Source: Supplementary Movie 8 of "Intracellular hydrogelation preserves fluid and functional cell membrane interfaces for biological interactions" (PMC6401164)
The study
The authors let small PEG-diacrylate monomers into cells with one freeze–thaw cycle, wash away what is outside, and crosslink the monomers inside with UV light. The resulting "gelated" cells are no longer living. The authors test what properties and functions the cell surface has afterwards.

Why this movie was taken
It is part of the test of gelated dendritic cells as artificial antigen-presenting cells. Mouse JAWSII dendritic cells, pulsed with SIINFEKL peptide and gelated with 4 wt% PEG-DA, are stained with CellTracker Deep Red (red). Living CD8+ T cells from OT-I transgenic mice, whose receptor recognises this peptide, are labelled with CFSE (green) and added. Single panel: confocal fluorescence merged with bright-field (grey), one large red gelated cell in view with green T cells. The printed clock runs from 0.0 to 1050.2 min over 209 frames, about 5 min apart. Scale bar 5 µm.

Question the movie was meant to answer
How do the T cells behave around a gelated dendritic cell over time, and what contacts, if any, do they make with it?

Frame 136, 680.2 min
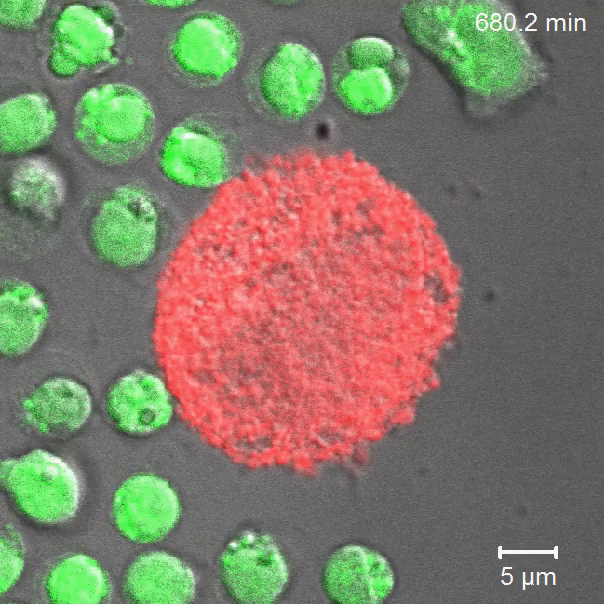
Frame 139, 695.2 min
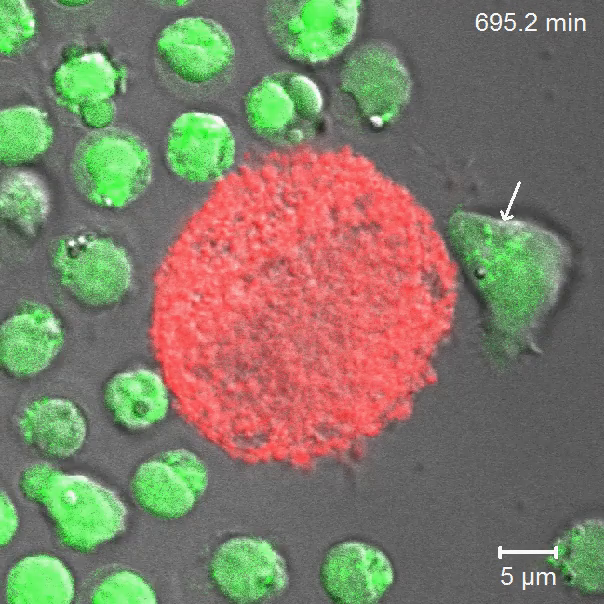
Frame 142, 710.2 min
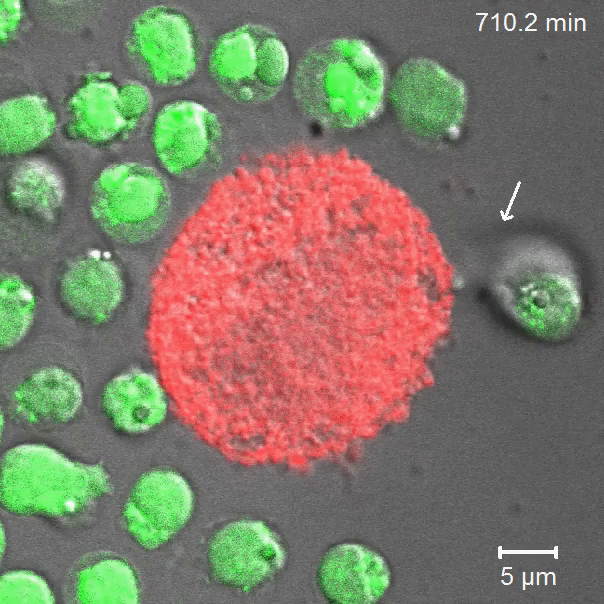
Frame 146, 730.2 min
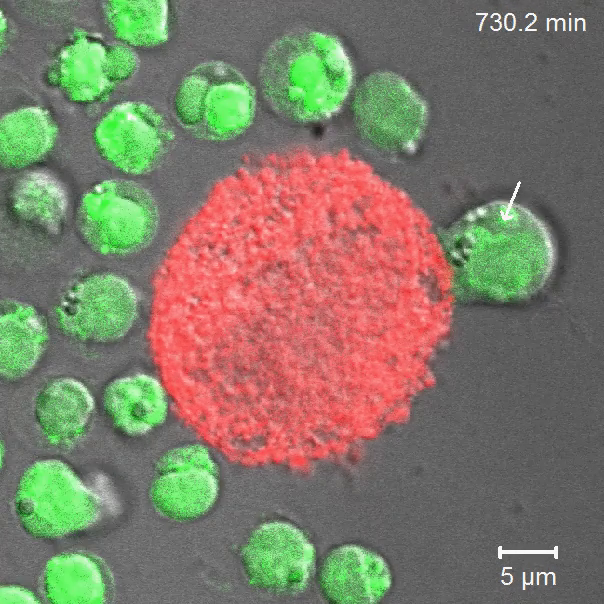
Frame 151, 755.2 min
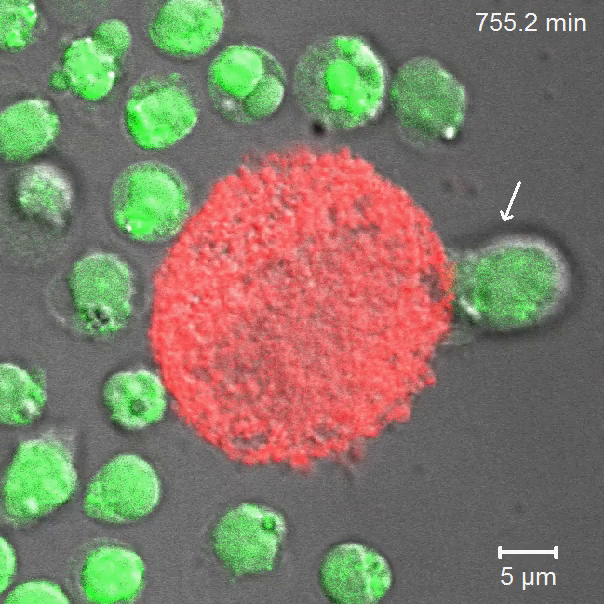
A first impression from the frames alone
The large, dim, vesicle-bearing cell may be a scavenging phagocyte rather than a T cell. This cell is up to about 13 µm, has thin lamellae, a cluster of refractile vesicles and weak CFSE. It explores the bare flank, stays there for hours and, if the same cell, engages again near the lower flank and underside. A small bright CFSE spot appears at its outer edge at 775 min, and a tip or spot is bright again at 930, 955 and 1050 min. Many neighbouring T cells look dead. Inference: a contaminating myeloid cell could carry CFSE picked up from T-cell remains and could be testing the gelated cell as an engulfment target too large to swallow. An enlarged activated T cell with a CFSE-rich uropod remains plausible. The distinction matters because this cell accounts for much late engagement counted as T-cell contact.

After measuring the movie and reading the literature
Dim late visitor: scavenger reading not supported
One dim, vesicle-filled cell that crawls over the dead gel-filled dendritic cell late in the movie is no larger than the bright crawling T cells seen earlier and is not seen eating anything, so nothing specific marks it as a scavenger, but without a marker its cell type cannot be decided and a low-dye activated T cell is only the likeliest guess.

The test that would settle this, a CD8 or myeloid marker, cannot be run here, and the test I could run on vesicle content was inconclusive. What follows concerns 1 cell in 1 movie.

A dim, vesicle-bearing cell crawls in late and stays against the gelated dendritic cell. It enters at about 675-685 min, is at the right flank from 690 to 915 min, then the lower flank to about 995 min, and is probably the cell seen until 1050 min after leaving the field. For about two of those hours it has no green signal because it lies outside the optical section, and its contact then cannot be judged.

It is truly dim: green excess of about 69-88, later mostly 53-61, against 126-143 in the bright crawling cells. A static cell fades only about 11%. But it is not unusually large: 8.3 um across in 13 frames against 8.0 um in 9 measurements of bright crawling cells, which also reach greater lengths, 14.0 against 12.5 um. Vesicles also occur in other cells, though its cluster is more prominent than in the bright crawlers.

Does it carry eaten dye? Label fills the body diffusely, as in direct or inherited CFSE. Vesicles are dimmer than the rest in 17 of 19 frames, but significantly so in only 7 of 17 and brighter in 2; dim round neighbours behave alike. So vesicles neither show nor exclude ingested material. The bright spot is at the margin, outside the body in 4 of 6 frames and just inside in 2. In two clear passes beside small round cells none was engulfed, and no red was gained in frames clear of the dendritic-cell edge. No cup or spreading rim was seen.

The likeliest identity is an activated OT-I T cell with low CFSE. The paper's co-cultures dilute CFSE, clearly by day 1 only at the highest T-cell ratio. Against it, no division of this cell was seen, culture time before clock zero is not given, and a dim cell also appears in the glutaraldehyde panel.

A contaminant remains a serious alternative. T cells were isolated from spleen by bead kit, stained afterwards and not sorted, so a leftover myeloid cell would be stained directly. The authors arrow this cell as an engagement. No other movie is described as containing T cells.

Conclusion: real dim cell, ordinary size, contact already shown by the authors. The scavenger reading lacks positive evidence; lineage and cause of dimness are untested. The nearest paper is the source itself; what is left as new is only the unanswered identity of this one cell.

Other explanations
(a) Myeloid contaminant directly labelled with CFSE, about 25%. FOR: bead-kit isolation from spleen before CFSE staining, no sorting; lamellae, many vesicles, granular CFSE. AGAINST: nothing decisive; size is like other motile cells.
(b) Scavenging phagocyte with CFSE picked up from T-cell remains (first reader), about 7%. AGAINST: label is diffuse rather than confined to vesicles; no engulfment in 0 of 2 clear passes beside small round cells (frames 186-187, 207-209); no red gain in frames clear of the dendritic-cell edge (r-b 0 to 0.7). The planned test of vesicle content is INCONCLUSIVE: vesicles average below the rest of the cell in 17 of 19 frames (ratio 0.57-0.99) but are significantly low against shifted masks in only 7 of 17, and are higher in 2 of 19 (ratios 1.10 and 1.21). Dim round cells behave alike (8 of 9 below 1). Acid quenching of fluorescein and refraction also weaken it. Since vesicles never clearly outshine the cell, positive evidence for eaten CFSE is lacking, but it is not excluded.
(c) Other CFSE-labelled lymphocyte (B or NK), about 7%; untested.
(d) Surviving ungelated JAWSII cell, about 2%: should be red (stained after gelation), not CFSE-labelled.
(e) Dim only from defocus, about 2%: still dim in sharp frames 137, 146, 153.
'Testing a meal too big to swallow': no cup, spreading rim or red uptake in in-focus frames; not assessable in frames 157-180.

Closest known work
Nearest, opened: PMC6401164 (source): same movie and same contacts, arrowed and read as T-cell engagement. Left as new: only that one of the arrowed cells is dim and vesicle-rich and that its lineage was not checked.
PMC6446909 (opened at passages): CFSE enters cytoplasm and nucleus and halves per division; no gelated cells.
PMC5501581 (opened at passages): splenic CD8 T cells form stable contacts with antigen-bearing dendritic cells and take up their membrane; living dendritic cells, whereas here no red transfer is detected.
Not opened: PMC3759284 (uneven CFSE sharing at division), PMC4629691 (T-cell motility and dendritic-cell contacts), PMC4789268 (frustrated phagocytosis on an opsonised surface).
Searches 18, 20, 25, 26, 36 returned no paper on a phagocyte mistaken for a T cell on gelated cells; that is not proof of absence.

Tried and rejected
Fixed low-threshold segmentation merged neighbours and favoured bright cells; replaced. First vesicle measure included arrow pixels and had no null, and I read it as 'vesicles are CFSE-poor'; the repeat with arrow exclusion and shifted-mask null did not bear that out consistently, so that argument is withdrawn to inconclusive. In frame 183 the picture shows a hole in CFSE at the cluster while the dark-spot measure gives 1.21: picture and measure disagree, so neither is used. Spot finder picked wrong objects in frames 150 and 188. Spot is not always outside the body (2 of 6 inside). Bright lower-left blast, frames 151-172: blebs and lobulates, completed division not established; it is not the source of the dim cell, which was already present.

